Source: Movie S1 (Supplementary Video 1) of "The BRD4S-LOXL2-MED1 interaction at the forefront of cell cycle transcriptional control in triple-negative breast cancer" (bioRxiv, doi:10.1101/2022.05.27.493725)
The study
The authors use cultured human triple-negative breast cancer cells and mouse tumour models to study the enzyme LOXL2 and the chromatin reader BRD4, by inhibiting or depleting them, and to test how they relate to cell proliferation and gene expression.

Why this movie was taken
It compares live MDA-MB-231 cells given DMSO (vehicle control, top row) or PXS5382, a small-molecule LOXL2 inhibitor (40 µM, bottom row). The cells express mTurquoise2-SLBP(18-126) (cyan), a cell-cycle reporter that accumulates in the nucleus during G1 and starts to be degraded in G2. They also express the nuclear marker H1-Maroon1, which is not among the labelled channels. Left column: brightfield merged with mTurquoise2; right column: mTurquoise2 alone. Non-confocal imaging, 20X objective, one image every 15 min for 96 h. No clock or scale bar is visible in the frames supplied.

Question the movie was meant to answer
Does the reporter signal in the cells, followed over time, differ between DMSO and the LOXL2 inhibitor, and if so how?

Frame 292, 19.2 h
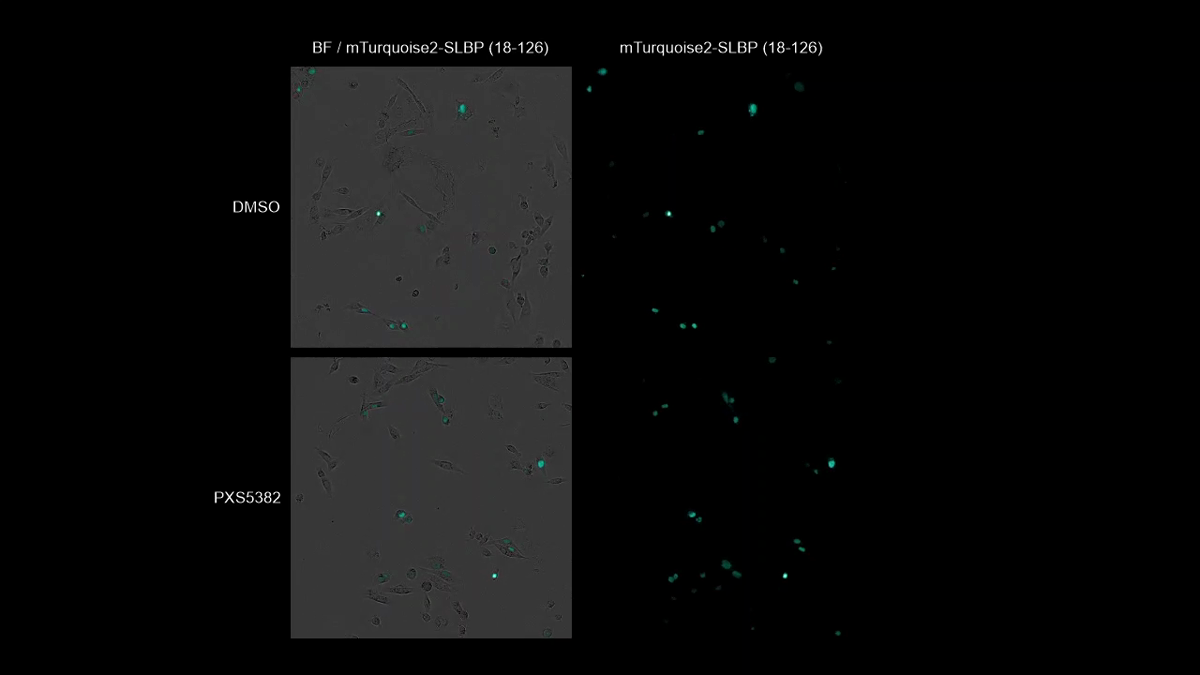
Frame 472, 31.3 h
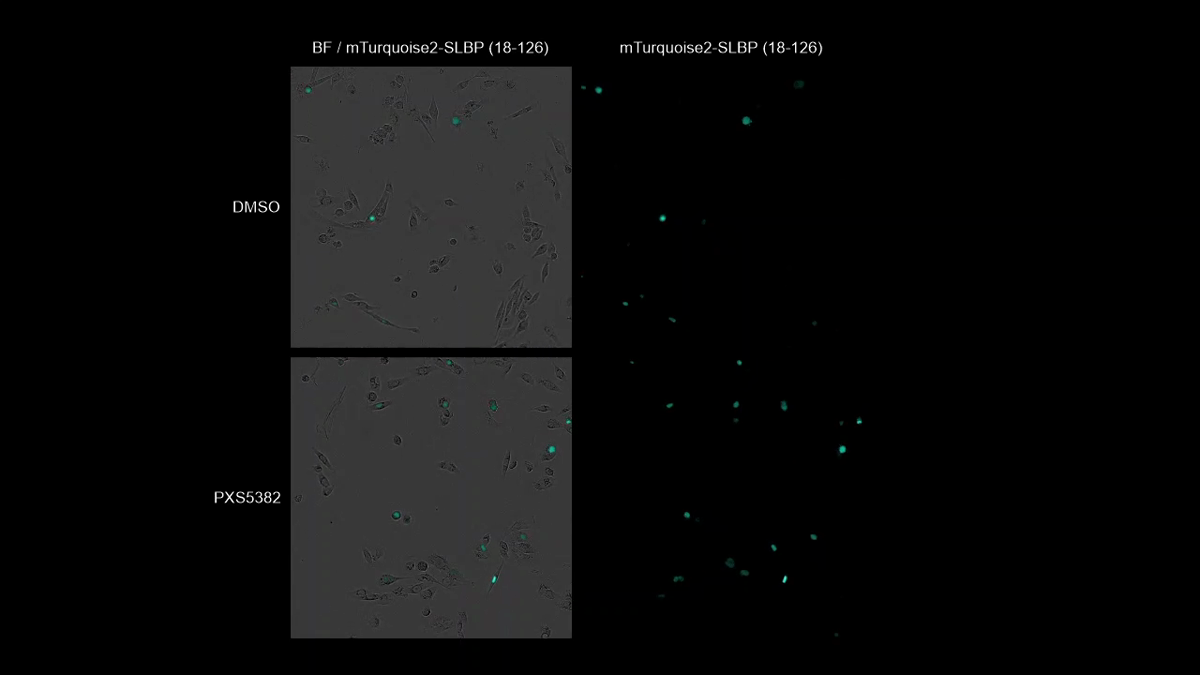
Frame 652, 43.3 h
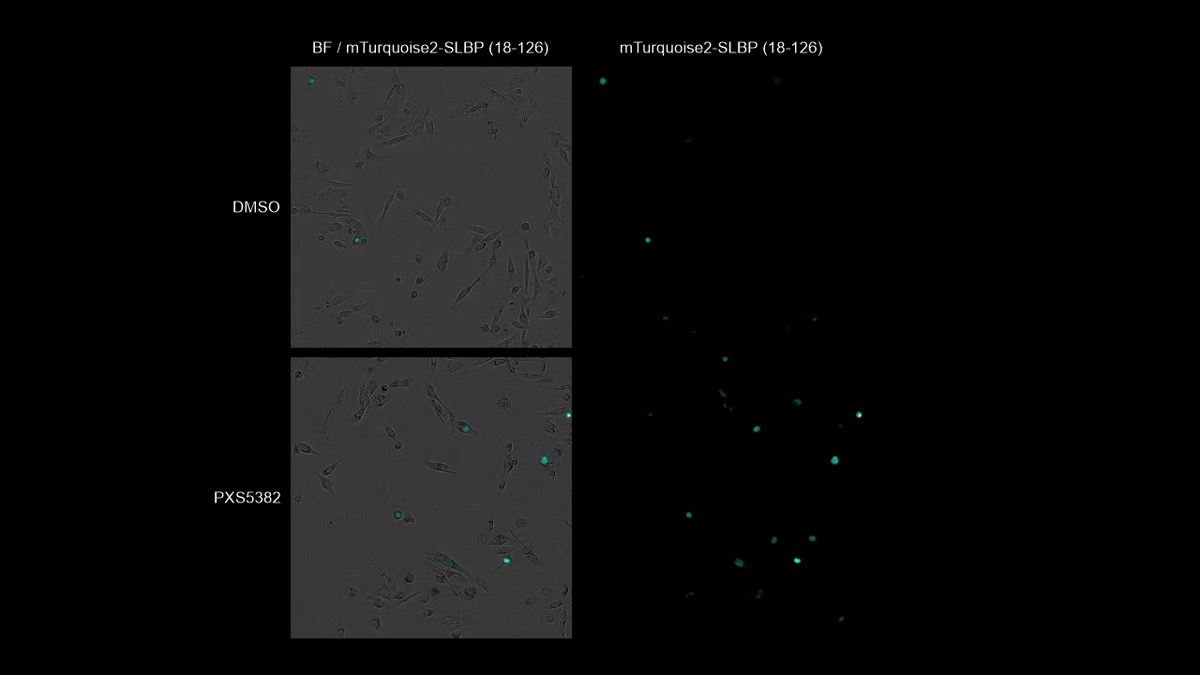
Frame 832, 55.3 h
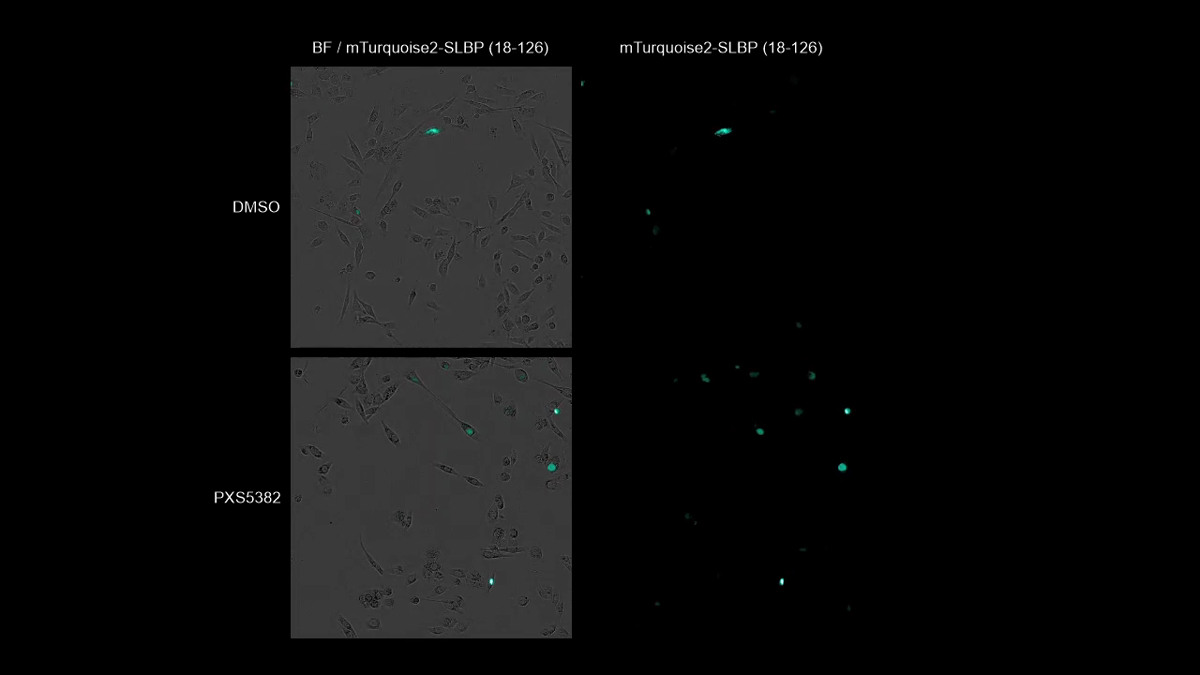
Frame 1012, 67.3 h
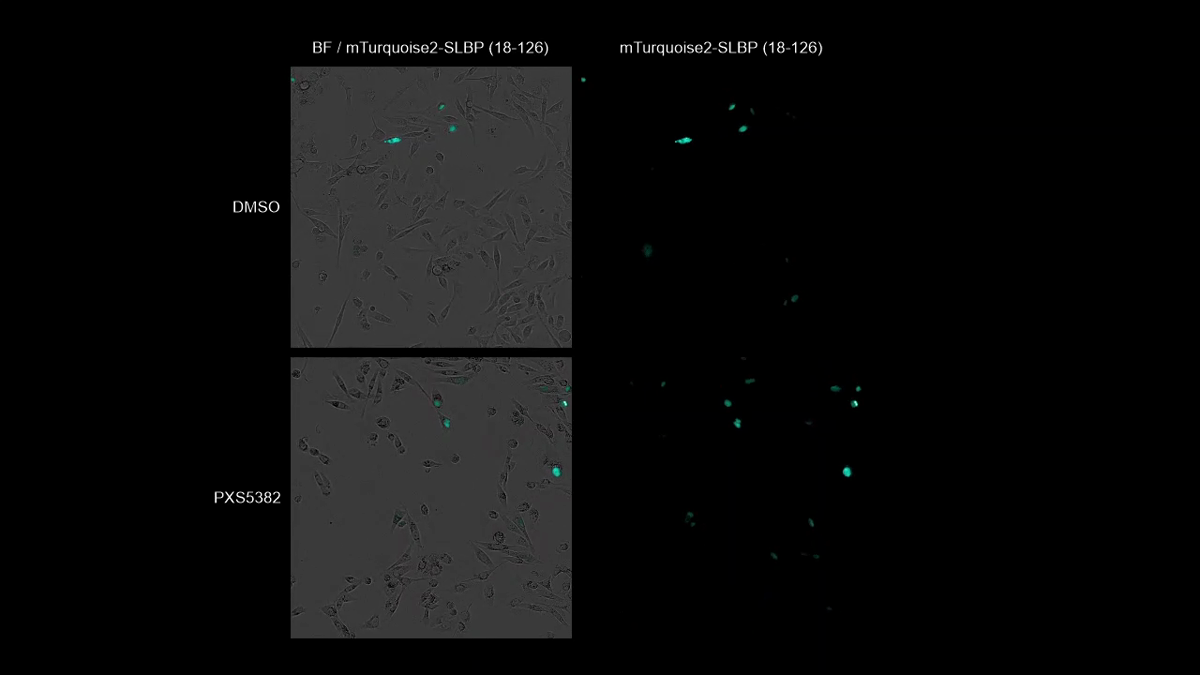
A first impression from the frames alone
Most DMSO cells become and stay reporter-dark although cycling cells should spend much of their time in G1/S, so reporter dilution or silencing may produce part of the treatment difference. Frames: DMSO cells cover steadily more of the dish, yet only about 4 nuclei are visibly labelled at 43.3 h and about 8 at 91.4 h. Refilling is clear in only a few nuclei. Known: this SLBP fragment should be present through G1 and most of S, so an unsynchronised cycling population should be largely labelled. Inference: either most cells express too little to see, or expression is being silenced or diluted at each division. Dilution would itself leave a slowly dividing treated population brighter. Retention under PXS5382 could then report fewer divisions rather than a longer phase before G2. These readings predict different mechanisms.

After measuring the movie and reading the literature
Cell-cycle label fades partly by losing the label
In one filmed field of untreated cancer cells, visible nuclei carrying a cell-cycle label fell from 35 to 4 in two days and then partly recovered, and in the single division that could be measured the label passed undimmed to both daughters, so a dark nucleus need not mark a cell-cycle phase, although label loss does not appear to explain most of the drug's effect.

The tests that would settle this cannot be run here: the movie has no H1 channel, there is one field per arm, and no second movie. The runnable test of dilution as cause of the drug effect, growth rate, came out against it.

The reporter, an SLBP fragment fused to mTurquoise2, should be bright in G1 and S, vanish as S ends, and return after mitosis. A growing population should be largely lit. The first reader noticed that control cells are not, and proposed dilution or silencing.

The darkening is real. DMSO reporter spots fell from 35 to 4 by 48 h while brightfield objects rose from about 72 to 111. It is not permanent: 18 were visible at 96 h, summed signal then matched the inhibitor arm, and late bright tracks reached starting brightness, which speaks against uniform silencing. The display floor is clipped, so dark means below display.

One DMSO cell divided at about 10.4 h without darkening: 9,028 units before, 8,800 in the daughters together, shared almost equally. Three nearby nuclei then faded in parallel for hours. This is the only secure case; of 20 automatic candidates, including this one, just one other, in PXS5382, looked like a lit division. It shows that the reporter can pass through mitosis, not how often.

The paper's Fig. S6D shows the same field with H1-Maroon1. By eye, H1 also dims and is missing from most late DMSO cells; I did not count it. The published version names one IRES vector for both labels. H1 dimming is not explained by G2 degradation. Flow profiles dominated by 2N DNA also fit poorly with phase as the only reason for darkness. Why label is lost, whether by silencing, non-integration, outgrowth or bleaching, is untested.

This does not explain most of the drug effect. Early decay is alike in the two arms (-0.067 and -0.062 log2 per h); they separate after about 24 h. By 48 h growth differs by about 0.17 generation, too little for 4 versus 17 lit spots. Treated cells start more new lit tracks and brighten, implying synthesis. A delay before G2 remains likelier; a drug effect on reporter expression is untested.

Fig. 4D already plots the fall and recovery; label loss is not discussed in the passages read. Loss of unintegrated lentiviral label in dividing cells is known. What remains is a caution resting on one division.

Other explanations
(a) Authors' reading, DMSO cells pass into G2 while PXS5382 delays G1-S. For: divergence after about 24 h; H1-positive, cyan-dark nuclei in DMSO at 24-48 h in Fig. S6D; recovery and refilling. Against as sole cause: 1 lit mitosis, H1 dimming, equal early decay. Main cause of the treatment difference: about 55%.
(b) The drug alters reporter expression or turnover rather than phase. For: the target axis is transcriptional and treated tracks brighten. Untested; about 20%.
(c) Photobleaching. Could give the shared early decay; does not explain late brightening in both arms. Contributor about 30%, sole cause under 5%.
(d) Unintegrated or silenced vector, or unlabelled cells outgrowing. Cannot be separated here; selection or cloning of the reporter cells is not described in the passages read. Undiminished brightest late tracks speak against uniform silencing.
(e) Display floor, focus and chance between two single fields. Clipping exaggerates darkness (about 11% of all cells lit at 96 h here; about 39% in Fig. 4D, denominator not stated). Fig. 4D's six replicates support the direction, not the size, of the difference.

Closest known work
Nearest opened: PMC3584425, integrase-minus lentiviral GFP falls from 31.8% to 0.7% of dividing COS-7 cells between days 3 and 20, integrating vector 28.4% to 22.6%. Same: label lost in dividing cells. Differs: constitutive GFP, slower, known non-integration. What is left as new: one measured division passing SLBP reporter through mitosis in this experiment, and the caution it implies.
PMC10701626 (opened): published version; same experiment, no label-loss analysis in passages read. PMC5512176 (opened): FUCCI4 commentary, SLBP fragment lost at end of S, back in G1; the lit mitosis departs from this. PMC4264771 (opened): IRES-downstream products often poorly expressed, so H1 may under-report cells. PMC6304118 (abstract only): single FUCCI-HeLa clone with colour ratios, a standard remedy for uneven expression. PMC5548384, the original FUCCI4 article, could not be opened. No paper on this for the LOXL2 experiment appeared in the searches made.

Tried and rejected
Differential dilution as the main cause of the drug effect: rejected, growth differs by only about 0.17 generation by 48 h. 'DMSO stays dark': rejected. Uniform silencing: not favoured, late DMSO tracks reach starting brightness. A second apparent lit division at 18.4 h: not used, conservation (5,131 -> 2,343 + 2,821) suggests a migrating daughter. Automatic lit-division search: 20 candidates, mostly neighbours or crossings, no rate taken. Lineage-level peak per generation: not possible, tracks fragment. H1 counts from Fig. S6D: not attempted, insets hide part of each field and reproduction is small.

